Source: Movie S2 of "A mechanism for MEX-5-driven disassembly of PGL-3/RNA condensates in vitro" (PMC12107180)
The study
P granules are membrane-less assemblies of protein and RNA in the germ lineage of the nematode Caenorhabditis elegans. The authors study how RNA and the RNA-binding protein MEX-5 affect condensates of the P granule protein PGL-3, mostly with purified components.

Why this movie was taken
It belongs to the opening in vivo test of the role of RNA. RNaseA, which cuts single-stranded RNA, was microinjected into the gonad of a young adult worm expressing PGL-3-mEGFP (bright signal = PGL-3). The stated dose is 0.5 µg/ml. The view is the germline syncytium, near the injection point. Each frame is a maximum intensity projection of spinning-disc confocal slices, taken every 15 min. The printed clock runs from 15 to 105 min, though the caption says 15 to 90 min after injection. Scale bar length not given. No control worm is shown.

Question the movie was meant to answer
Does RNaseA injection affect the amount, shape or location of PGL-3 signal in the germline over time, and if so how?

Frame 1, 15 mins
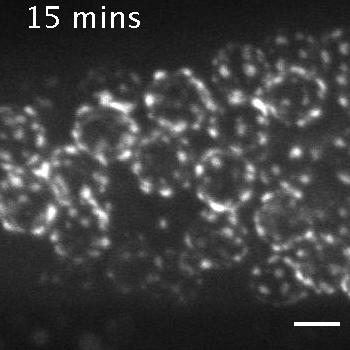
The germline here is a syncytium: germ nuclei sit in open compartments that share cytoplasm through a central core, the rachis, so injected enzyme can probably reach many of them. From other work, P granules in this tissue sit on the cytoplasmic face of the nuclear envelope, over clusters of nuclear pores, where they meet newly exported transcripts and help small-RNA pathways sort them. PGL-3 is a scaffold protein that condenses by self-association and can bind RNA; Vasa-like GLH helicases help keep granules at the envelope. By cutting single-stranded RNA, RNaseA tests whether RNA helps hold PGL-3 in the condensed phase or at the nucleus.

At 15 min PGL-3 is still strongly condensed and mostly perinuclear. It outlines many nuclei as broken rings of separate granules, some flattened into elongated patches along the envelope, while the surrounding cytoplasm is dim, so little PGL-3 appears dispersed. Spots that seem to lie inside nuclei are probably granules on their upper or lower surfaces, flattened in by the projection; a few between nuclei may be detached or belong to nuclei only partly captured. The enzyme has already had 15 min to act, so this is an early state, not an untreated baseline.

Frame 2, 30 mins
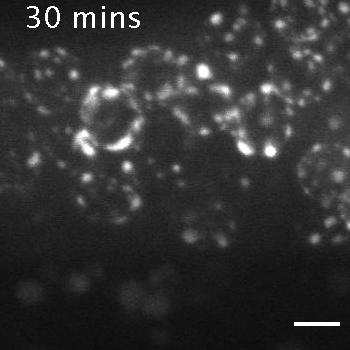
PGL-3 is now less evenly spread over the germ nuclei, and much of the change happens on the same nuclei. The tissue has shifted, but six or seven nuclei keep their arrangement and can be matched by it, though single granules cannot. Within the shared region, condensed PGL-3 is down by about a fifth, unevenly. One nucleus keeps as much PGL-3 as before, now drawn into thick, bright crescents pressed against its envelope; another keeps its share but carries bright beads along one side; others have lost a third to half of theirs and are marked by thinned rings or scattered spots.

This fits RNA cleavage weakening the contacts that spread granules along the envelope, perhaps by removing transcripts emerging at the pores. In other work, depleting RNA polymerase II also reduces perinuclear P granules and releases them into the cytoplasm (PMC12050070), so a tether that depends on new RNA is plausible here. A condensate that loses its grip on a surface tends to round up, and neighbours can fuse or grow at each other's expense. No fusion or detachment can be followed across a 15-min gap, however. The cytoplasm stays dim, so there is no clear sign of released PGL-3, although a little spread through the shared syncytium could be hard to detect.

A different depth could still explain part of the thinning, since some nuclei are now less fully captured, and injection damage is not excluded.

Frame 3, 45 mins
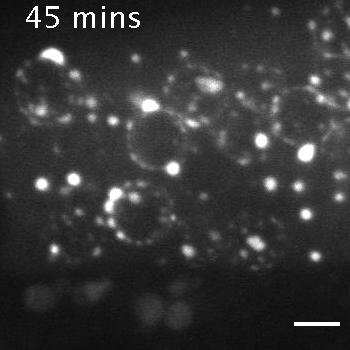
PGL-3 is gathering into rounder, more compact and brighter condensates rather than dissolving. The brightest bodies are about twice as many as at 30 min and mostly near-circular instead of elongated, while total condensed signal has not fallen. One nucleus shows the redistribution clearly: its envelope keeps only a thin, faint rim, with most of its PGL-3 in a few bright bodies, including a nearly spherical bead at its edge. Other smooth spheres lie away from any visible rim, probably free in the shared cytoplasm, which is still dim.

This strengthens the idea of weakened envelope contacts. If cutting RNA removes pore-side tethers, surface tension would pull flattened granules into beads, and fusion or transfer of protein between granules could enlarge them. PGL-3 self-association would keep them condensed, as purified PGL-3 condenses without RNA (PMC13121748). Losing the perinuclear anchor EGGD-1 likewise sends PGL-1 into large granules in the rachis (PMC10520050), so detachment alone can favour coarsening. Touching granules on a lower nucleus could be merging, but may only overlap in projection.

The response remains uneven: one nucleus carries a bright cap, another a beaded arc. These nuclei cannot be matched securely to those at 30 min, but sparse nuclei now show clear outlines, so partial capture explains less of the thinning. Injection stress remains possible.

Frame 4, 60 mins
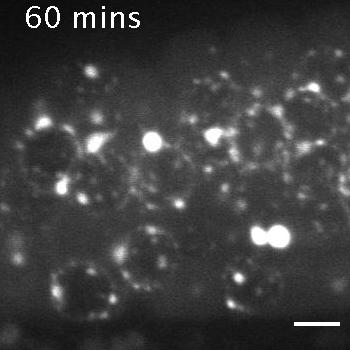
PGL-3 is still coarsening: the round beads are fewer, and the largest are wider than any at 45 min, though saturation exaggerates their size. Two of the largest touch between nuclei with a narrow neck. They may be fusing, but small liquid P granules in embryos merge within seconds to minutes, so these could also be slow to coalesce, or simply overlap in projection. Fusion and transfer of protein from small to large granules could both produce this growth, probably driven by PGL-3's self-association.

Loss of envelope contact remains incomplete. A large condensate between two nuclei tapers into thin tails that seem to follow their envelopes, as if it still wets them, and several nuclei keep beaded arcs or patchy rings. Enzyme dose may differ across the syncytium, or some tethers may not depend on RNA. The tissue has shifted again, so these nuclei may be newly in view rather than recovering. Cytoplasmic haze is slightly higher, too little to establish that PGL-3 is dissolving.

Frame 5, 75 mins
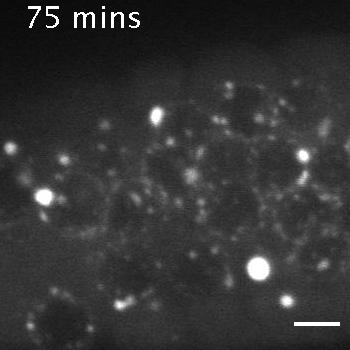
PGL-3 is now being lost from condensates, not only moved off the envelopes: condensed signal across the view is roughly half that at 60 min. Several nuclei appear as dark, nearly bare compartments outlined only by faint mesh and small dim spots, while the brightest signal sits in a handful of compact bodies. The thick, tapering patches seen at 60 min are largely absent, which supports loss of envelope wetting as RNA is cut.

The touching pair is no longer visible. One almost perfect sphere lies in the same region and may be their fused product, rounded by surface tension as a liquid would be. It is no wider than the larger partner was, however, whereas joining two spheres of the pair's sizes should give one about a sixth wider. Fusion would therefore need some PGL-3 to be lost as well, or the smaller partner may have dissolved or moved away; saturation blurs the comparison.

Small granules still ring one nucleus, so some attachment persists. Dim granules may be feeding large ones, but that alone should not lower the total. Condensed signal held roughly steady from 30 to 60 min, so steady bleaching fits poorly with this sudden drop. The cytoplasm shows no matching rise, and nuclei are not securely matched to 60 min, so a depth change or material leaving view could still contribute to the apparent dissolution.

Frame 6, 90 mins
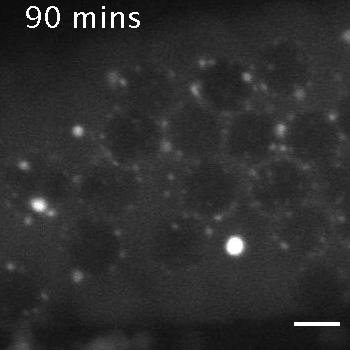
PGL-3 is now probably dissolving overall, not just redistributing into larger granules. The germline has moved nearly as one sheet, so about ten nuclei can be matched to 75 min, and within the region they share condensed signal has fallen by more than half. These nuclei have almost lost their PGL-3 and keep only a few small, mostly dim granules at their edges, often where neighbouring nuclei meet.

The bright sphere keeps its place among the same nuclei, so it is almost certainly the same body, and it is about a fifth narrower. A bright granule that lay near it is gone without the sphere growing. Coarsening alone does not fit: a large granule fed by small ones should grow as they vanish. RNA loss may act twice, first on envelope attachment, then on condensation itself.

The lost PGL-3 does not build up visibly around the nuclei. The cytoplasm has dimmed rather than brightened, and the nuclei stand out mainly because their granules are gone. Released protein could be diluted through the large shared cytoplasm or degraded. Bleaching probably contributes to the general dimming, but condensates have lost a larger share of their signal than the cytoplasm.

The nuclei remain well-defined and closely packed, so gross tissue collapse is unlikely. Because most of the nuclei are the same, a different field is not the explanation, though a modest depth change could be.

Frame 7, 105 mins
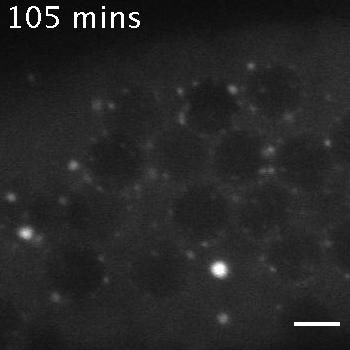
PGL-3 condensates are still losing signal, almost as fast as in the previous interval and largely in place. The germline has again shifted almost as one sheet, and now many single granules as well as nuclei can be matched. Condensed signal in the shared region falls by nearly half; the typical matched granule keeps its position beside the same nucleus but loses about a third of its brightness. The large sphere persists, about a fifth narrower and less saturated, and I see no fusion among the matched granules. Small granules and the sphere fading together do not fit coarsening alone; they fit gradual dissolution, perhaps as RNA loss leaves PGL-3 less able to stay condensed.

The cytoplasm is also slightly dimmer, by about a tenth, with no visible gain to account for the lost PGL-3. The granules fade by a larger fraction, so bleaching shared equally by both is not a full explanation, although unbleached autofluorescence could make the haze look stable. A focus change or PGL-3 degradation could contribute too. A few granules have newly appeared, including one beyond the sphere, probably from another depth.

The nuclei stay intact and almost bare, so perinuclear PGL-3 has not recovered. Without a buffer-injected control, RNA cleavage remains the favoured cause, not a proven one.

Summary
P granules in the germline syncytium are PGL-3-rich condensates that normally sit over nuclear pores, where emerging transcripts can enter them. At 15 min PGL-3 still outlined many nuclei as broken rings of granules and flattened patches. By 30 min rings had thinned on several of the same nuclei while one kept its PGL-3 in thick crescents. At 45 min PGL-3 was in rounder, brighter bodies, some apparently free of any nucleus; at 60 min these were fewer and larger, two of them touching, while others kept tails along envelopes. By 75 min most nuclei in view were nearly bare. From then on the same nuclei can be followed, and condensed signal roughly halved every 15 min. One bright sphere shrank from 75 to 105 min, then at 120 min was only a faint disc, at least two-thirds down in peak brightness.

The sequence suggests weakened attachment and coarsening first, then net loss of condensed PGL-3. Cutting RNA could do both, by removing pore-side tethers and then lowering PGL-3's tendency to condense. Fusion, release into cytoplasm and RNA cleavage itself were not directly seen.

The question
The movie answers partly. After injection, PGL-3 changes in all three respects. Location: perinuclear rings at 15 min are almost gone by 90 min. Shape: flattened patches give way to rounder, larger bodies at 45 and 60 min. Amount: condensed signal stays roughly level from 30 to 60 min, then falls steeply to 120 min, with no recovery. The frames from 75 to 120 min are the best evidence for loss, because the nuclei and the sphere can be matched. From 105 to 120 min the sphere loses most of its signal while matched small granules typically lose about a sixth. Uniform bleaching would not do that, though the sphere may also have drifted in depth.

Cause is not settled. There is no pre-injection frame or control worm, and only one gonad is shown, although the caption gives n=3. Another movie of the paper shows PGL-1 still ringing germ nuclei over half an hour of imaging in a worm for which no RNase is mentioned, but it is a different protein and magnification, so not a control. Nuclei are not securely matched between 30 and 75 min. Injection damage, bleaching, focus or PGL-3 degradation could contribute. Cytoplasmic haze rises slightly at 60 min and later dims, so the fate of the lost PGL-3, and its total amount, cannot be judged.

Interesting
1. PGL-3 coarsens before it is lost, so envelope attachment may need more intact RNA than condensation does. This fits other work: depleting RNA polymerase II releases P granules from nuclei (PMC12050070), while purified PGL-3 condenses without RNA (PMC13121748). I am fairly confident in the order, less in the cause. Test: compare active and inactivated RNaseA, with nuclear pores labelled and frames every few seconds.

2. Neighbouring nuclei differ: between 15 and 30 min one keeps its PGL-3 while others lose up to half, and at 60 min beaded arcs and tails persist. Attachment may partly rest on RNA-independent tethers such as GLH proteins, or enzyme dose may vary. The unevenness is clear, its cause uncertain. Test: co-inject a tracer and repeat in *glh* mutants.

3. The sphere outlasts most granules, then fades abruptly. It narrows from 75 to 105 min, but from 105 to 120 min it dims with little change in width, as if it lost PGL-3 throughout its volume rather than only at its edge. Movement out of the imaged depth is the main alternative. The dimming is secure, its mechanism a guess. Test: deeper stacks, with photobleaching recovery and RNA staining of large and small bodies.

